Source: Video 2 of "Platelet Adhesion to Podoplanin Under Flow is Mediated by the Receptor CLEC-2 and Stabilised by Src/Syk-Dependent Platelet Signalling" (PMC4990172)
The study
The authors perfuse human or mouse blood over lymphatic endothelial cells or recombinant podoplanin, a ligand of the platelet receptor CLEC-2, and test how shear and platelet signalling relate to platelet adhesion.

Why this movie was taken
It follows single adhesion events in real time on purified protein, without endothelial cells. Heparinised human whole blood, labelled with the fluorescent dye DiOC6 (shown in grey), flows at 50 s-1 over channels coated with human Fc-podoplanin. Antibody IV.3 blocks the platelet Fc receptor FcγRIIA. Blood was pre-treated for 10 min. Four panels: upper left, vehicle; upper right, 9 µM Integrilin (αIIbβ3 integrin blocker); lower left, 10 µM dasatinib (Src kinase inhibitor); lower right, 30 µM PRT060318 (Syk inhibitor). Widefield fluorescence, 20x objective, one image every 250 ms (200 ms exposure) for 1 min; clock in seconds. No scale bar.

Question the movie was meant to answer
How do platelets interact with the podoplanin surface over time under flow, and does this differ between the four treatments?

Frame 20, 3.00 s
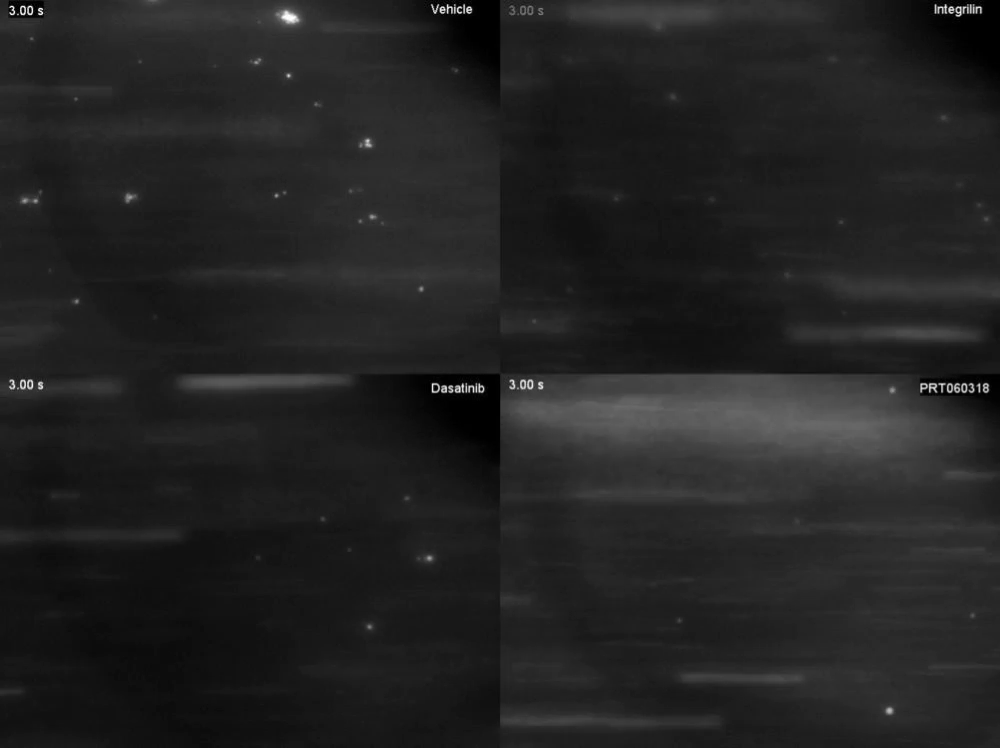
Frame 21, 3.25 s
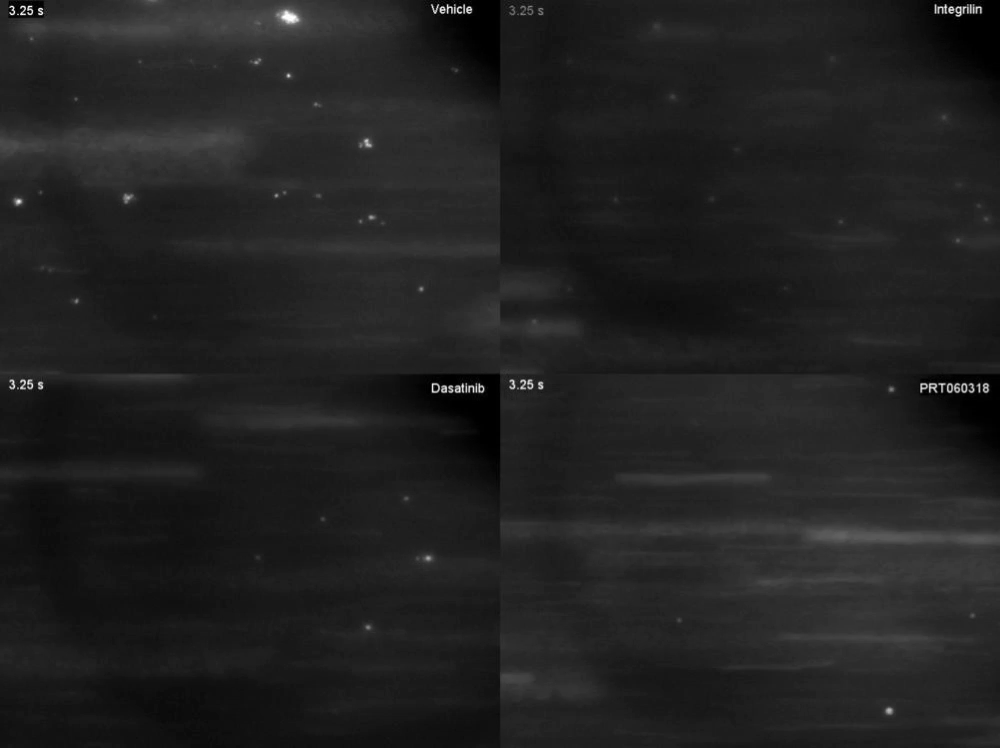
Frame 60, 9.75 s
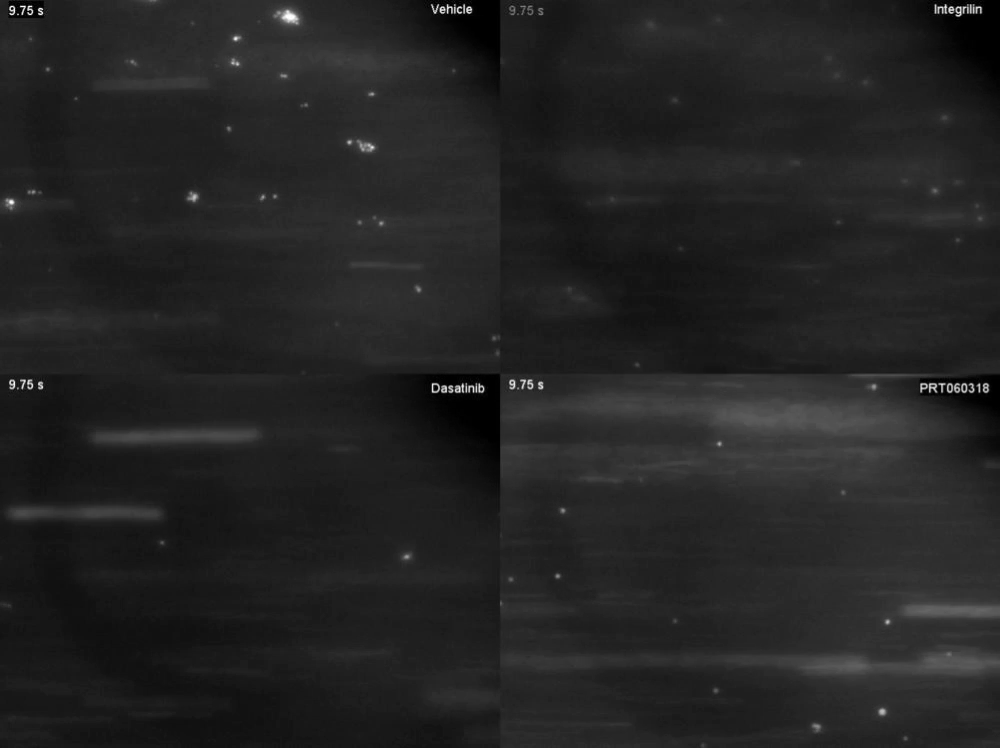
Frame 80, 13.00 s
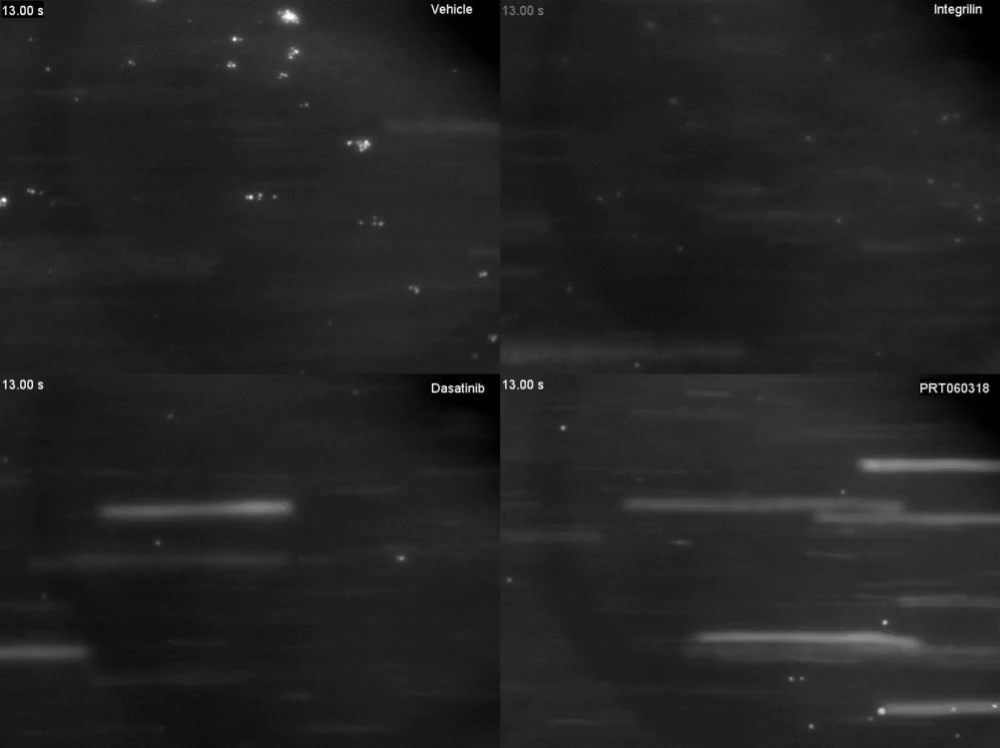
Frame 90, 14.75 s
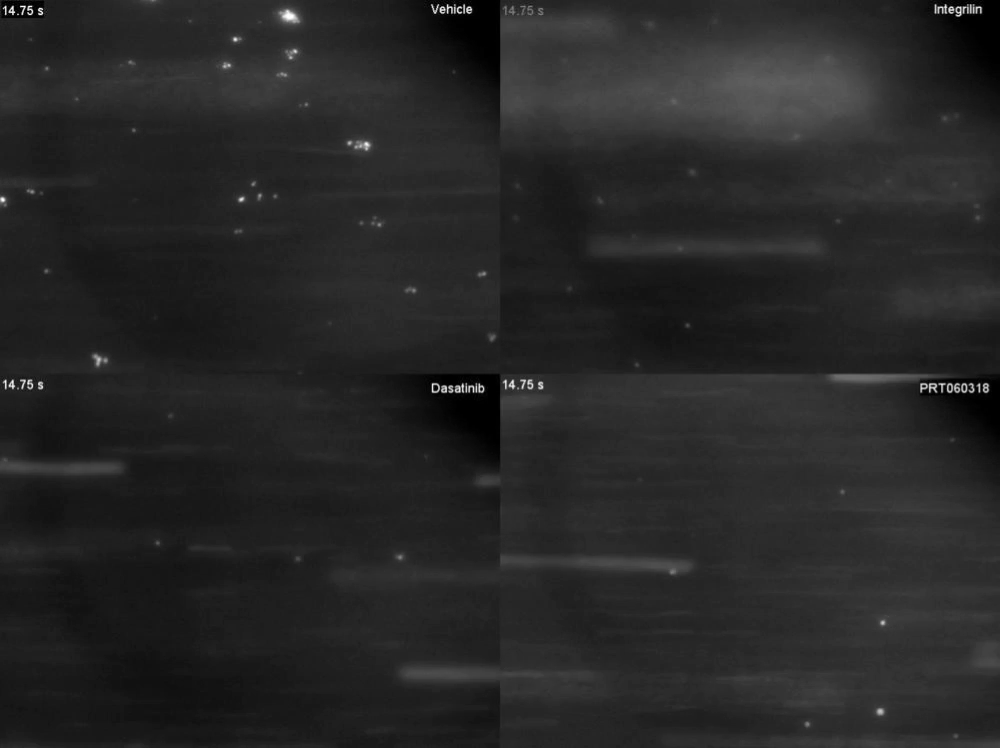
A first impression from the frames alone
Vehicle aggregates grow in jumps by catching whole clumps, some probably released upstream. Seen: compact multi-platelet bodies stop at sites within one or two image intervals (14.75, 17.25, 31.00, 36.00, 42.75 and 50.25 s). Twice a group left its site just before a similar one appeared downstream on nearly the same line (about 3.00 and 26.00 s). Known: CLEC-2 signalling can activate αIIbβ3 and so link platelets. Inference: podoplanin may prime platelets into cohesive clumps that detach and reseed the surface, so attachment would be a relay of catch, prime, release and recapture. Clumps already present in the blood or shed from the tubing are an alternative. Single-cell adhesion counts would miss this route.

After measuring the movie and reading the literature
Platelet clumps land whole; a few hop downstream
In one untreated field on podoplanin, seven large jumps in deposit size came from whole platelet clumps caught from the flow within half a second, and three small groups appeared to let go and be caught again downstream, but none of the seven large clumps had a visible source in the field.

The deciding tests are missing: nobody sampled the incoming blood for clumps, viewed the inlet, or perfused two labelled batches. What follows is what one field per treatment can show.

In the untreated panel, deposits grow partly in jumps. After removing repeated frames, 6 of 6 arrivals named by the first reader are real, and a seventh occurs at 46.75 s. Each adds roughly 6 to 20 platelets' worth of light within one or two images. Several bodies are plainly lobed groups, one landing on bare surface. Independent single platelets would almost never coincide so. The seven jumps make up somewhat under half of the panel's rise, an approximate figure.

Three small groups appear to hop: each leaves, and a comparable body appears downstream on nearly the same line within about half a second. Two show a transit streak; in one of these the signal recovered is only two thirds of that lost. This is not a measured relay: automatic pairing found no preference for downstream over the impossible upstream direction, and 0 of 7 large jumps has a matching source in the field.

The treatments give a mixed answer. On purified podoplanin, gains above 10k were 10 of 192 arrivals in vehicle, 0 of 243 with Integrilin, 0 of 187 with dasatinib and 1 of 564 with PRT060318. This fits αIIbβ3 holding large clumps together. On lymphatic endothelium the vehicle panel again catches large bodies whole, but Integrilin blood also delivers some multi-platelet or diffuse bodies, smaller than the largest in vehicle. The integrin role is therefore an inference, strongest in the main movie.

Capture of whole clumps is seen; release and recapture is likely for a few small groups; priming by podoplanin is untested. Bright bodies pass early in the endothelial movie, and landings do not rise significantly with time, so clumps already in blood or tubing are the likelier source of the large landings. The rarity of large landings under Src or Syk block is the best argument left for upstream formation, but weaker sticking would give it too.

The paper reports aggregation, its block by Integrilin, rolling and stability, and explains aggregates by later platelets joining attached ones. It does not describe whole-clump capture. Priming upstream with adhesion downstream is known for other agonists (PMC5409849). What remains is modest: event counts here mix single cells with clumps.

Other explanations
1) Clumps preformed in blood or tubing (about 60%). For: 0 of 7 large jumps has an in-field source; bright thick streaks pass in Video 1 from the first seconds and a large body lands by 17 s; Syk-blocked blood delivers groups of 4-5 platelets. Against: gains >10k in Video 2 are 0/187 with dasatinib and 1/564 with PRT060318, so the clumps depend on signalling or on firm sticking. Streaks do not decide: Integrilin has as many (Video 1, >60 units: vehicle 60, Integrilin 74).
2) Podoplanin priming, shedding and reseeding (20-25%). For: three small-group hops; Src/Syk sensitivity. Against: no in-field source for large clumps; no direction excess; the rise of landings with time (6, 6, 9, 11 per 15 s) is not significant (p=0.52; halves p=0.22).
3) Antibody-driven clumping through FcγRIIA: possible in Video 1 (Methods list no IV.3 there), unlikely in Video 2.
4) Leukocytes, alone or carrying platelets: not excluded for the round 31.00 s body and for diffuse Integrilin bodies in Video 1 (28.0, 57.0 s); the lobed 14.75, 17.25, 36.00 and 42.75 s bodies look like platelet groups.
5) Focus change, splice, chance meeting of singles: rejected.

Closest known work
PMC5409849 (opened at passages), nearest: an upstream surface agonist primes platelets, which are released and adhere more downstream. Same: adhere, release, prime, recapture. Differs: other agonists, population readout, no tracked clumps. Left as new: time-resolved whole-clump landing and three apparent small-group hops on podoplanin.
PMC4990172 (source, opened): same movies; αIIbβ3-dependent aggregation, no whole-clump capture.
PMC4276840 (opened at passages): Src/Syk support platelet adhesion to mouse LECs at 50 s-1 with αIIbβ3 blocked.
PMC4587843 (opened at passages): CLEC-2-dependent large aggregates on smooth muscle cells under flow; no clump landing in the passages read.
PMC9604507 (not opened; title and abstract opening): reversible αIIbβ3 activation and thrombus instability.
Searches in checks found no clump relay on podoplanin; they cover openly licensed titles and abstracts only.

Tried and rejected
Automatic departure-arrival pairing with time-shift and reversed-direction controls: no direction-specific excess. Bright streaks as a count of clumps in blood: not discriminating. Time trend of large landings: not significant. My first claim that large clumps do not land with Integrilin in Video 1: withdrawn. The earlier count of arrivals above 4000 (vehicle 33/350, Integrilin 1/236, dasatinib 3/107, PRT060318 17/472) includes rolling groups counted again, so the compact-box test is preferred; in that test low thresholds pick up passing streaks, so only gains >10k are used. Video 1 Integrilin detections at 4.0 s are background brightening.

